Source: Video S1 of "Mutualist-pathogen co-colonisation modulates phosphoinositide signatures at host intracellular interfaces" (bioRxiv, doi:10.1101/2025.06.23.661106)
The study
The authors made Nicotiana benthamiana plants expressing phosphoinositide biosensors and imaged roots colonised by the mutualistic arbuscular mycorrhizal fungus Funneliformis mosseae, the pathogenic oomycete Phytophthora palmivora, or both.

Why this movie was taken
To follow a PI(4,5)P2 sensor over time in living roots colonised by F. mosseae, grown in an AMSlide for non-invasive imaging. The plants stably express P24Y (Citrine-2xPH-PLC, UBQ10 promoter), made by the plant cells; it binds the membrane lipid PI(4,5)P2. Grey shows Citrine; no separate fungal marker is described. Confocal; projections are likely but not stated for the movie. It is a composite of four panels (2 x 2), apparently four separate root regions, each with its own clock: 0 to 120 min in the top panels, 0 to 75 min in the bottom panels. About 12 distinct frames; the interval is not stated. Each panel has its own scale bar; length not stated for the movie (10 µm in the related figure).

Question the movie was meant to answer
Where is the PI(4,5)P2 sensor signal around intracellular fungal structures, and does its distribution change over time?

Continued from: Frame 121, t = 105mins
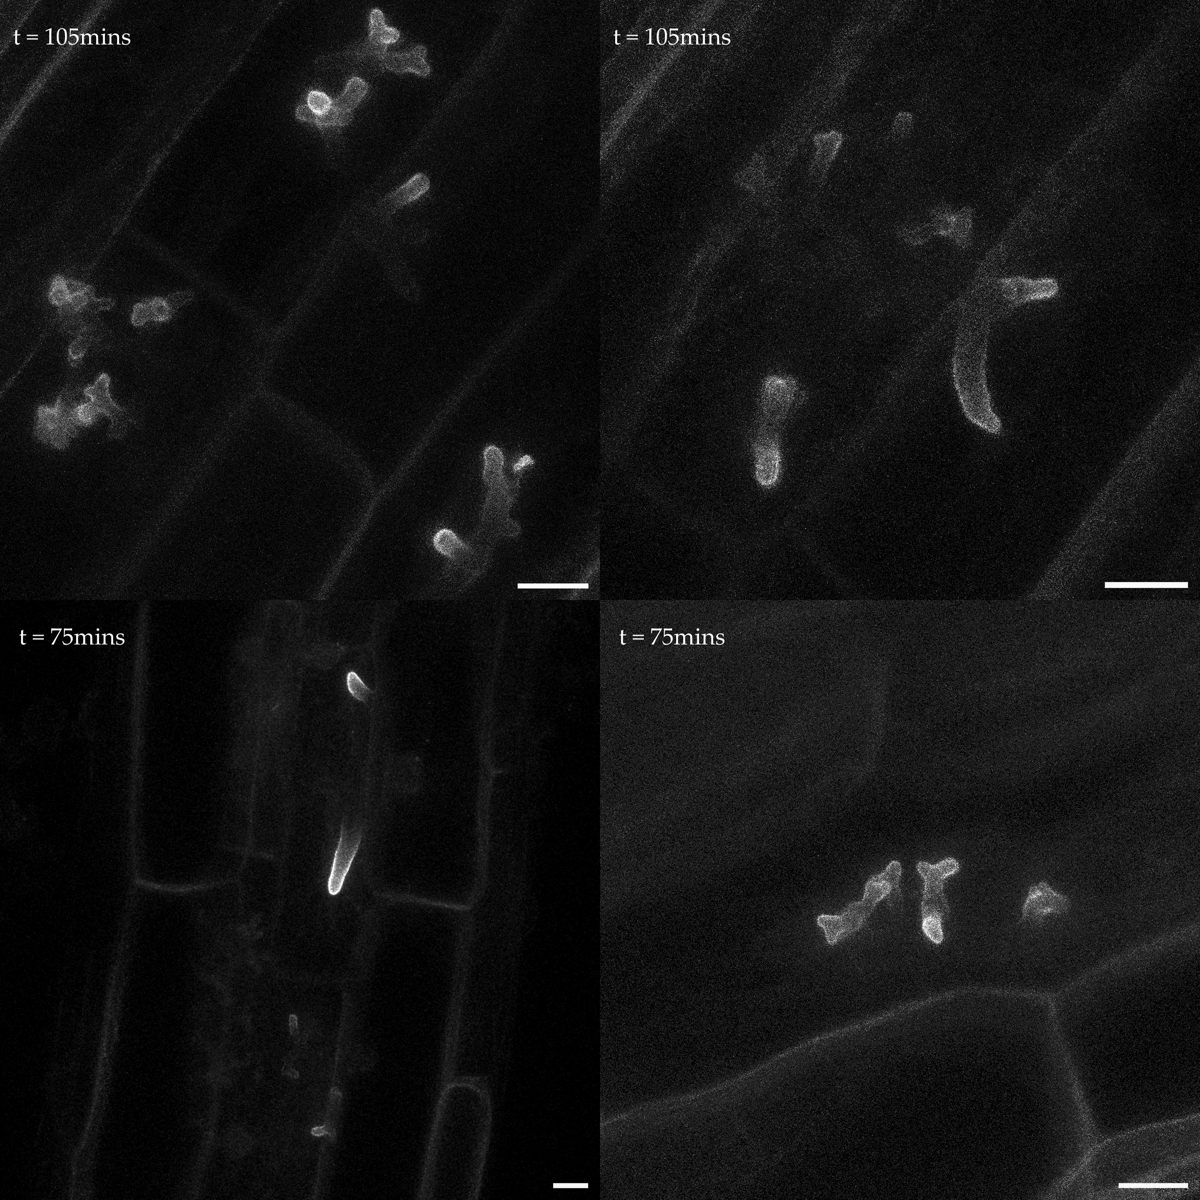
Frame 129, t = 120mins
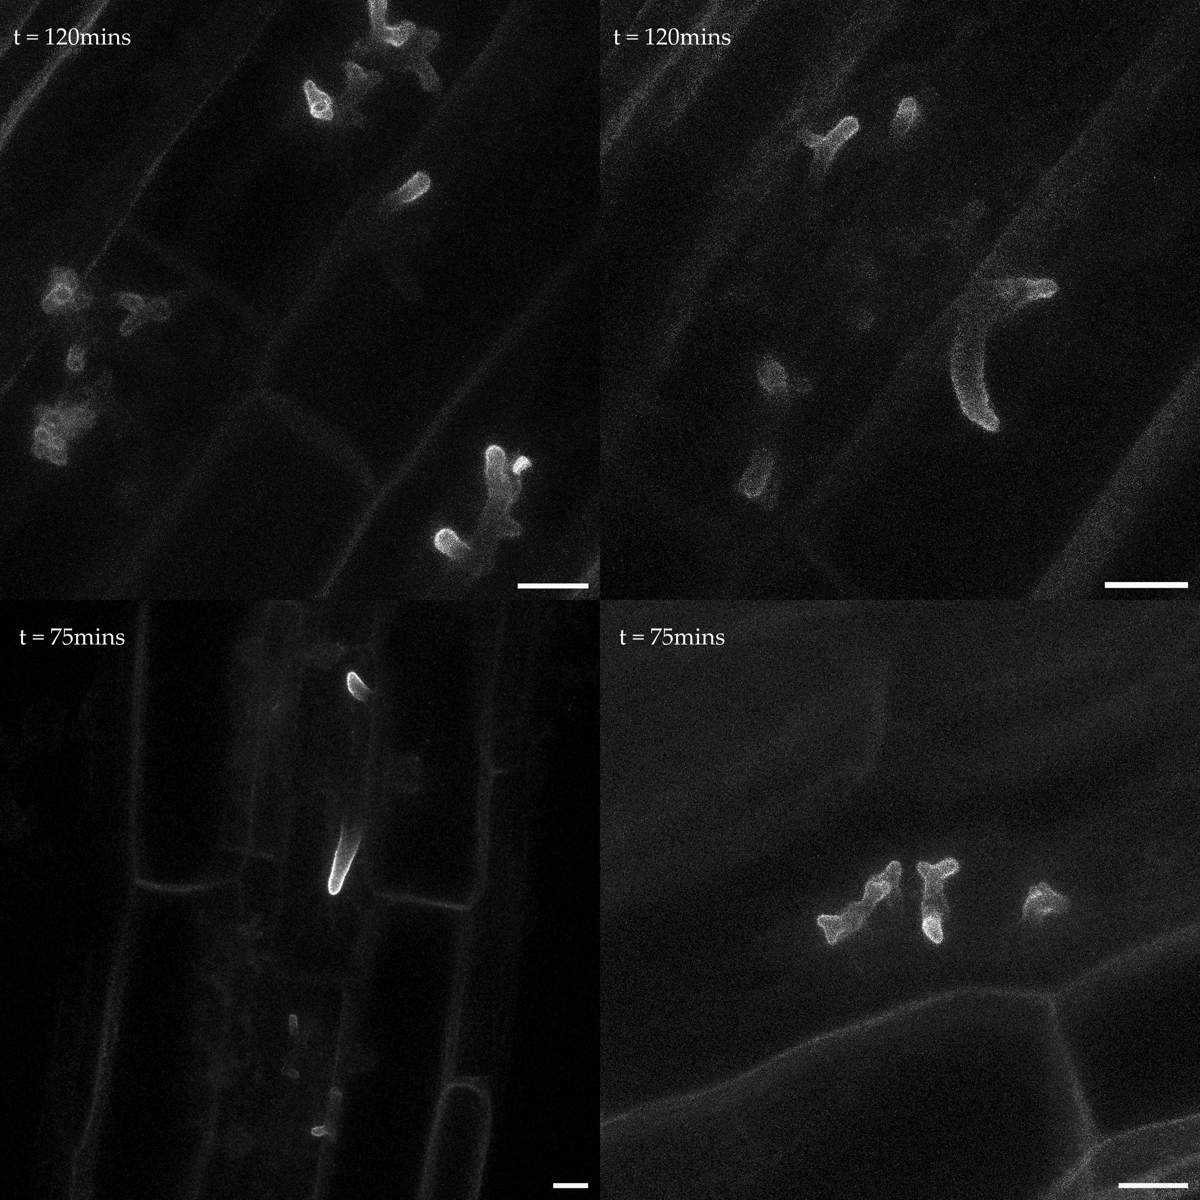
The fungus is still forking as the upper recordings end, and the host's PI(4,5)P2 enrichment is shifting to different branches rather than declining everywhere. In the region with the intrusion at the cell wall, a triangular head has opened into two unequal arms, with P24Y outlining the longer one, and a nearby faint stub has gained a bright rounded cap. Meanwhile both ends of the barrel-shaped branch have dimmed and its middle has almost vanished. A small side arm at one end and a flared other end suggest further division with falling lipid, although the branch may also be leaving focus, as the lobed head near the wall probably has.

Beside the upper cluster, the intense rounded lobe now has a tapered extension, supporting the end-on explanation for some of its brightness. Within the cluster, a compact two-lobed branch has spread into dimmer arms, again consistent with decline after splitting. The long intrusions keep their shapes, but not all their tips stay bright. One finger of the three-fingered intrusion brightens again while its sisters become barely visible, and on the thick intrusion the side-branch cap stays bright beside a dim trunk. A thin thread running alongside that intrusion now ends in a very bright, compact head. PI(4,5)P2 may therefore mark membrane competent to grow as well as membrane actively expanding. The lower regions have not advanced.

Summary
*F. mosseae* grows inside root cortical cells while the host extends a membrane sleeve around each branch. P24Y shows that the host concentrates PI(4,5)P2 in patches of that sleeve, well above its level along most of the plasma membrane. At t = 0, signal is strongest at many rounded tips and flank bumps, while a finely branched cluster, probably a more mature arbuscule, is faint. By 30 min, single tips in the upper regions have forked; by 60–120 min, further tiers of lobes have formed, with signal appearing on new ends and fading from many older stalks and split heads. On the lower regions' own clock, the hypha-like intrusion's bumps become knobs by 30 min, short branches by 45 min and forks by 75 min, while its original tip fades. Another intrusion stands almost still for 30 min with a bright tip, then advances by about a third, over half and two-thirds of a scale bar in successive 15-min steps, its bright zone moving with the tip. The intrusion at the cell wall hardly changes shape in 120 min. The host probably uses this lipid to direct membrane delivery and remodelling, but the movie does not show secretion.

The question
The movie answers the question clearly for location and broadly for change. P24Y marks host membrane around intracellular fungal structures, most strongly at tips, bumps and young branches, and weakly around many trunks and the fine cluster. Its distribution is dynamic: it follows new forks (upper regions, 0–120 min), shifts from an old tip to flank outgrowths (hypha-like intrusion, 0–75 min) and advances with an elongating tip (lower clock, 30–75 min). Enrichment is not tied strictly to visible growth: some static tips stay bright or even brighten. Whether the lipid causes growth remains unanswered. There is no fungal or general membrane marker, and in rice a neutral periarbuscular membrane marker is itself strongest at trunk and branch tips (PMC13282384), so some tip brightness could reflect membrane amount. That marker also stays strong on mature fine branches, so the faint P24Y there may be a real lipid difference. Focus and overlapping membrane limit conclusions about fading or lost branches, and the upper regions also dim overall early on.

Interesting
First, four bright bumps at t = 0 occupy one flank of the hypha-like intrusion, and all four later become branches. Three brighten strongly as they rise; the fourth grows as tall while much dimmer and gains a bright end only at 60 min. The host may mark branch sites early, or respond to fungal bulging already under way. Confidence is high for the sequence, low for who leads. Faster imaging with a fungal marker, plus local PI(4,5)P2 depletion, would test this.

Second, tips may compete. The hypha-like intrusion's main tip fades as its flank branches grow, the elongating intrusion's side arm fades as its tip advances faster, and one finger of a three-fingered intrusion brightens between 60 and 120 min as its sisters fade. Fungal resources or host lipid-making machinery could be limiting. Confidence is low to moderate because focus contributes; volumetric imaging and laser ablation of one tip could test it.

Third, a bright tip does not tell when growth will come. One side branch lengthens by 30 min, then keeps its bright cap for 90 min without extending, whereas the elongating intrusion's tip is about equally bright while still and while advancing. A finger that dims while static until 60 min flares at 75 min and is a cross by 90 min, brightening only as it restarts. PI(4,5)P2 may mark growth-competent membrane in some tips and return with growth in others. Confidence is moderate; longer tracking with exocytosis and PIP5-kinase reporters could show what precedes restart.

